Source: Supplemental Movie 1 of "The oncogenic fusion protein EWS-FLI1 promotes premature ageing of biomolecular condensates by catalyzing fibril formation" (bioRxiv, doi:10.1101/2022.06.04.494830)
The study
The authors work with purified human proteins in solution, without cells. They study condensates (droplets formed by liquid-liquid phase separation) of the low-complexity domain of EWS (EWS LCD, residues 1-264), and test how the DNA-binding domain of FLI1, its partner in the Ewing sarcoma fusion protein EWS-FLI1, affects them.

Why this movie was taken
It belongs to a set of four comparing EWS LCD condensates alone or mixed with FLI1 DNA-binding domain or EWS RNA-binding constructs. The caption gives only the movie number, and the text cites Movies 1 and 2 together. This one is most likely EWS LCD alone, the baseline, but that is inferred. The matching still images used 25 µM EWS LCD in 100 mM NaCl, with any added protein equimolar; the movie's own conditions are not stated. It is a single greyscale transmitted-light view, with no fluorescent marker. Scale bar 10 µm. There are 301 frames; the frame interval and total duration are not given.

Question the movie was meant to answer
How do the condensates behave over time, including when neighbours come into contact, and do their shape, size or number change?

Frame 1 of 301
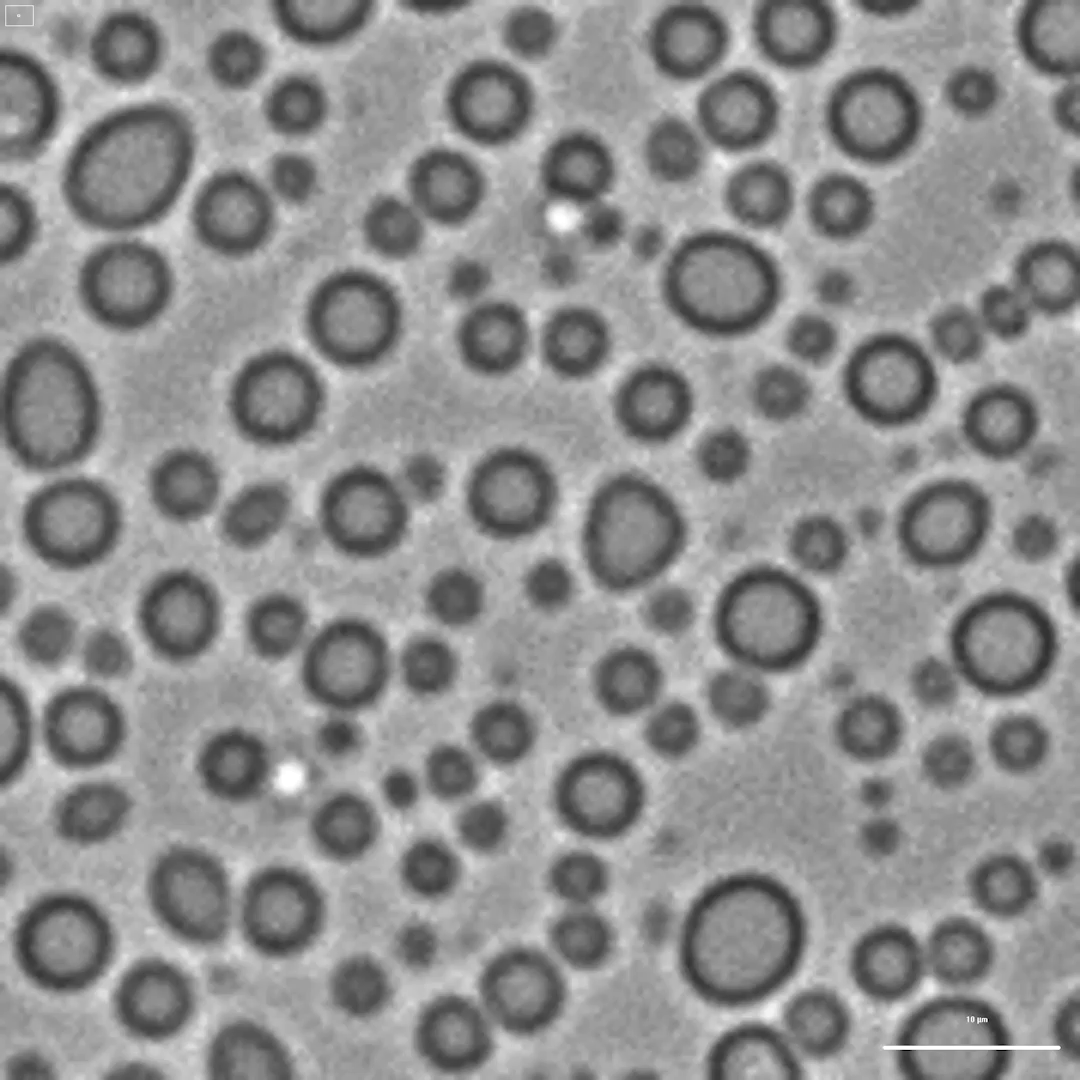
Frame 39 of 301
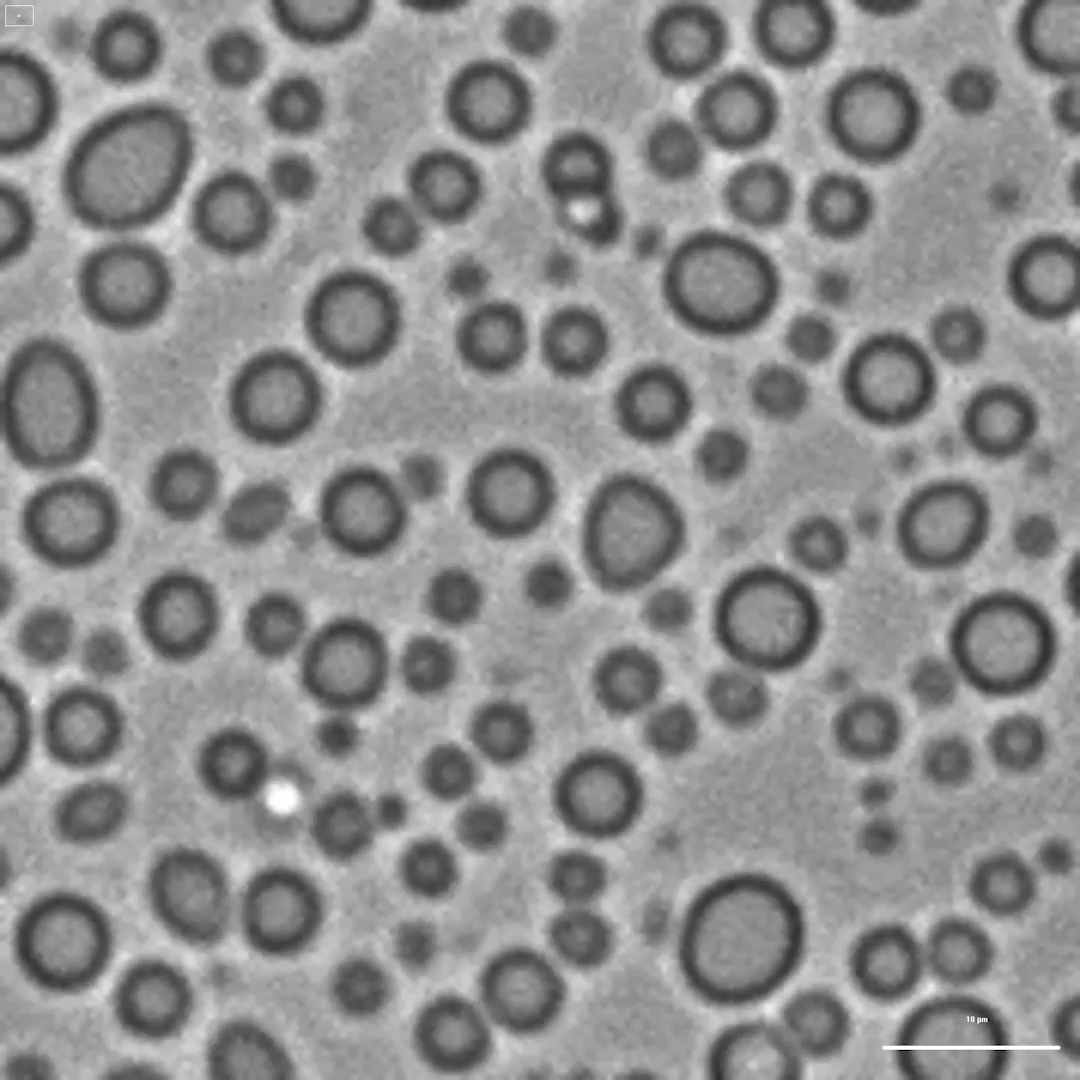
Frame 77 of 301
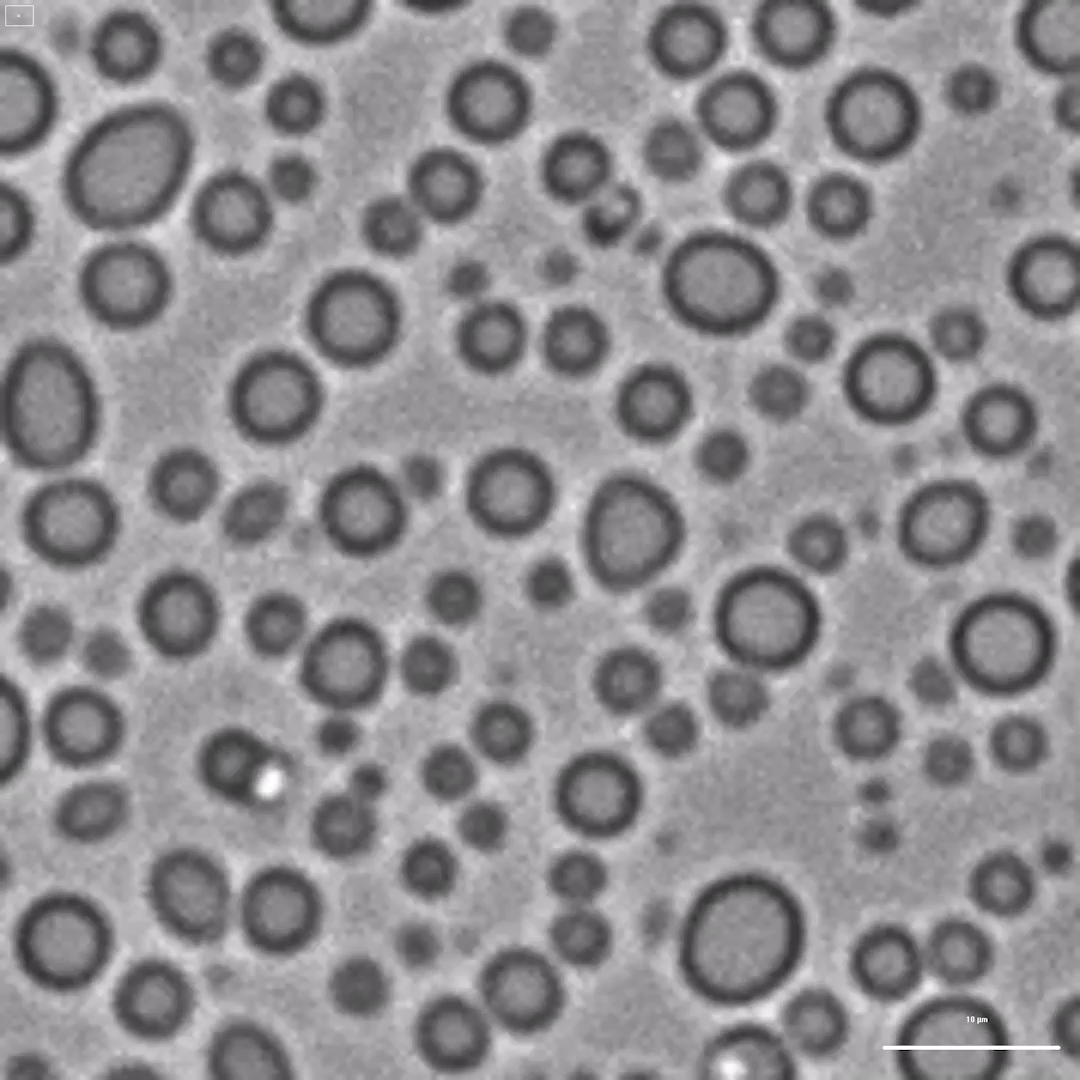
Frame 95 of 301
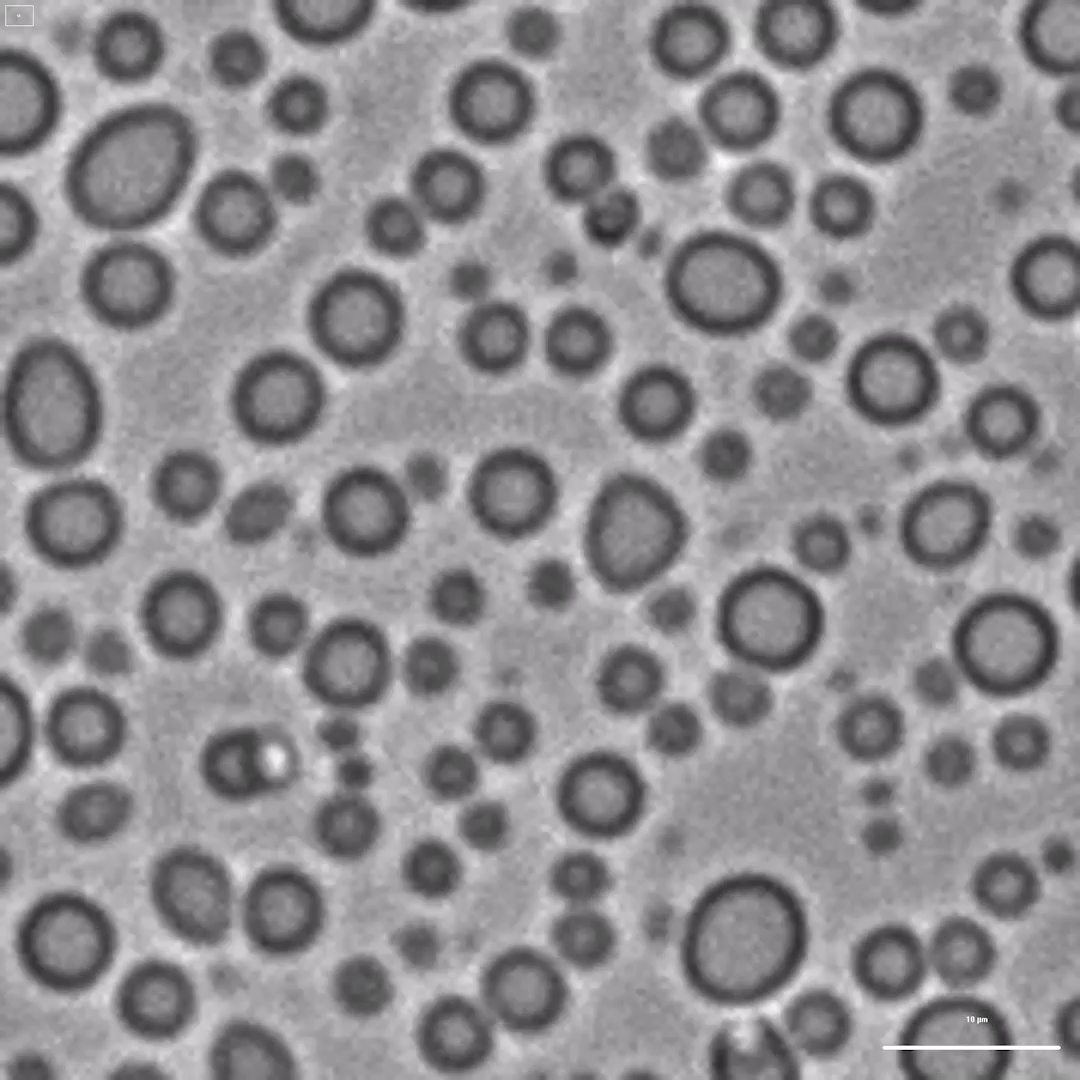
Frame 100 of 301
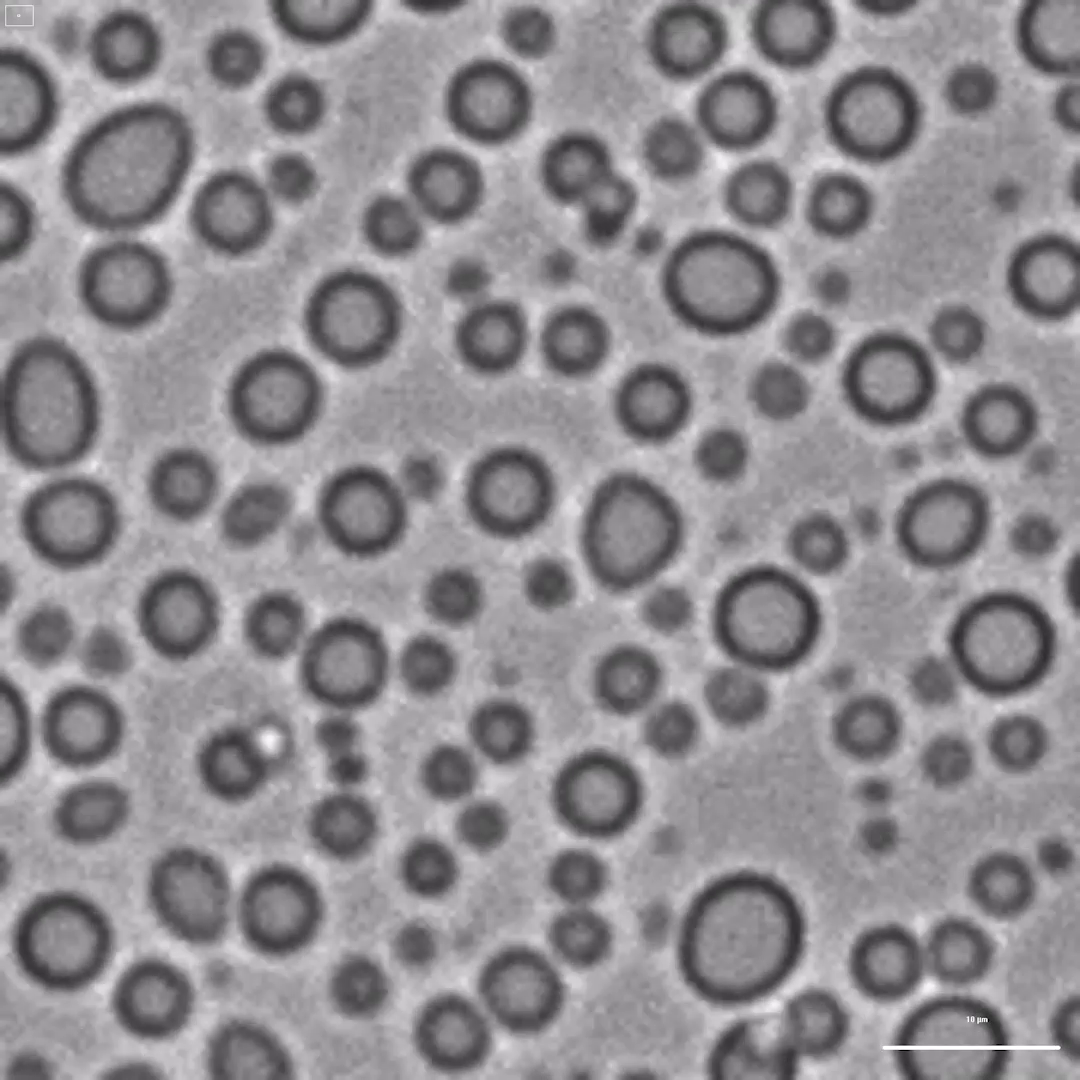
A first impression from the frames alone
Three mobile droplets follow the same optical sequence, bright to pale-ringed to dark, before they fuse or disappear into a fusion product. The body beside the isolated host is an intense bright spot to about frame 86, a paler-centred ring around 95-138, and a dark overlapping disc by 206-223; one round droplet replaces the pair at 224. The lower-edge body is bright to about 103, pale-patched near 140, dark near 206-215, and gone when its neighbours merge at 222. The upper-cluster body passes through the same stages earlier (bright to about 35, ringed by 39-78, dark by about 86-129) and fuses by 180. Settled droplets around them keep constant contrast, so global focus drift is a poor explanation. Inference: the bodies descend slowly through the focal range and join only once near the settled droplets' height, so 'film drainage time' may partly be descent time. A change in droplet refractive index or composition is a more speculative alternative. Against one-way ageing, the later rider on the large left oval dims at 249 and is bright again at 258-266.

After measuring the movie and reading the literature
Bright bodies are probably droplets sinking through focus
Small protein droplets that look like white spots and then pale-centred rings (dark by the end in this movie) are most simply ordinary droplets sinking through the microscope's focal plane, although no height was measured, some brighten again, and in a companion movie four of five apparent mergers came before any dark stage.

The explanation below was not tested directly: the files contain no z-stack, height calibration or frame interval. Two results also limit it. In Movie 4, 4 of 5 apparent mergers happened while the body still had a pale centre, and across Movies 3 and 4, 5 of 20 followed tracks grew bright again (by eye).

What is seen in Movie 1: two of the three named bodies can be followed from white spot through pale ring to dark disc and fusion. Beside the isolated host, centre brightness falls from 255 to 184 near frame 100, about 140-170 at 110-135, and 70 just before the merger between 223 and 224. The tracker strays at 146-166 and a pale centre is still visible at 172, so the onset of the dark stage is uncertain. The upper body darkens over 116-140 and merges between 179 and 180; its apparent earlier darkening is a neighbouring droplet. The lower body starts as a faint patch, becomes brightest near 77-90, and merges at 222, but is cut by the image edge twice.

The simplest cause is height. A simulated transparent sphere with fixed index goes from blur to white spot, ring and dark disc as it passes through focus. In Movies 3 and 4, 12 of 38 bright mobile tracks both rise and fall in brightness, 13 only rise, 9 only fall and 4 do neither; the strips show blurred arrival. Settled droplets keep their contrast to about 1%, against focus drift. Both measured products gained about one droplet's volume, against dissolution. A composition change large enough to do this would have to reverse the sign of index contrast.

What does not hold is a strict one-way order ending in dark, then fusion. Some bodies brighten again, on large droplets or in the open, some reach a ring and stay separate, and some merge at the ring stage. Body A lies almost concentric with its host at 164 and 188-200, so it probably sits on top rather than at the same height. Descent may lengthen apparent fusion times, but the share was not measured.

The paper, in the passages and Figures 2, 3 and 5 examined, does not discuss this; Figures 1, 4, 6 and 7 were not opened. Depth from defocus is established (PMC3104330). What remains is a caution for timing fusion from single-plane films.

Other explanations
Change in refractive index or composition, about 6%. For: brightness depends on index, and height was not measured. Against: a fixed-height switch from bright to dark centre would need the index contrast to change sign in the simulation, and blurred arrival is not explained. Not excluded for small partial changes added to descent.
Shrinkage or dissolution, about 4%. Against: ring-derived volume gain at fusion in 2 of 2 products measured. Ring radius is an optical proxy and settled droplets may be flattened, so this is a rough test.
Global focus drift, about 1%. Against: settled contrast flat to 1%; bodies pass the stages at different frames in one field.
Solid contaminant or bubble, about 2%. Against: A and B merge into larger products; not tested for bodies in Movies 3 and 4.
Other or mixed causes, about 2%.
Within the height explanation: reversible bobbing or riding over droplets rather than one-way descent; the 5 of 20 re-brightening tracks favour some of this.

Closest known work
Nearest opened: PMC3104330 (part read), height from out-of-focus appearance of small bright sources on an inverted microscope. Same: defocus encodes height. Differs: calibrated multi-plane optics and point sources, not refracting droplets. PMC12291466 (part read): holography separates size and index of PopZ condensates, and suggests long settling times hide some from DIC. Same: settling affects what is imaged. Differs: no bright-to-dark sequence, no fusion timing. PMC10586374 (part read): condensates resting on coated surfaces by confocal z-stack; sequence not described in passages read. Abstracts only: PMC11788481, PMC8514506, arrested fusion and fusion dynamics. Bright centre on one side of focus and dark on the other for a sphere is general optics knowledge, reproduced; I did not open a paper showing it for condensates. Left as new: only the caution for timing fusion from single-plane condensate movies.

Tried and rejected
The first body-A track used a wrong host position (picture header not subtracted) and was redone. Region traces of a check partly cut off A and are used only for C and drift; the settled-droplet points there may be misplaced, so the focus control was redone over all dark rings. A check was cropped off target. The bright-spot detector in the main movie picks up bright gaps between droplets (124 tracks), so counts use Movies 3 and 4 only. Earlier wording 'fuses 60 to 80 frames after darkening' was withdrawn because A's dark date is uncertain. Strip outcomes in a check are by eye, not measured. The simulation uses assumed NA and index and is not a calibration.

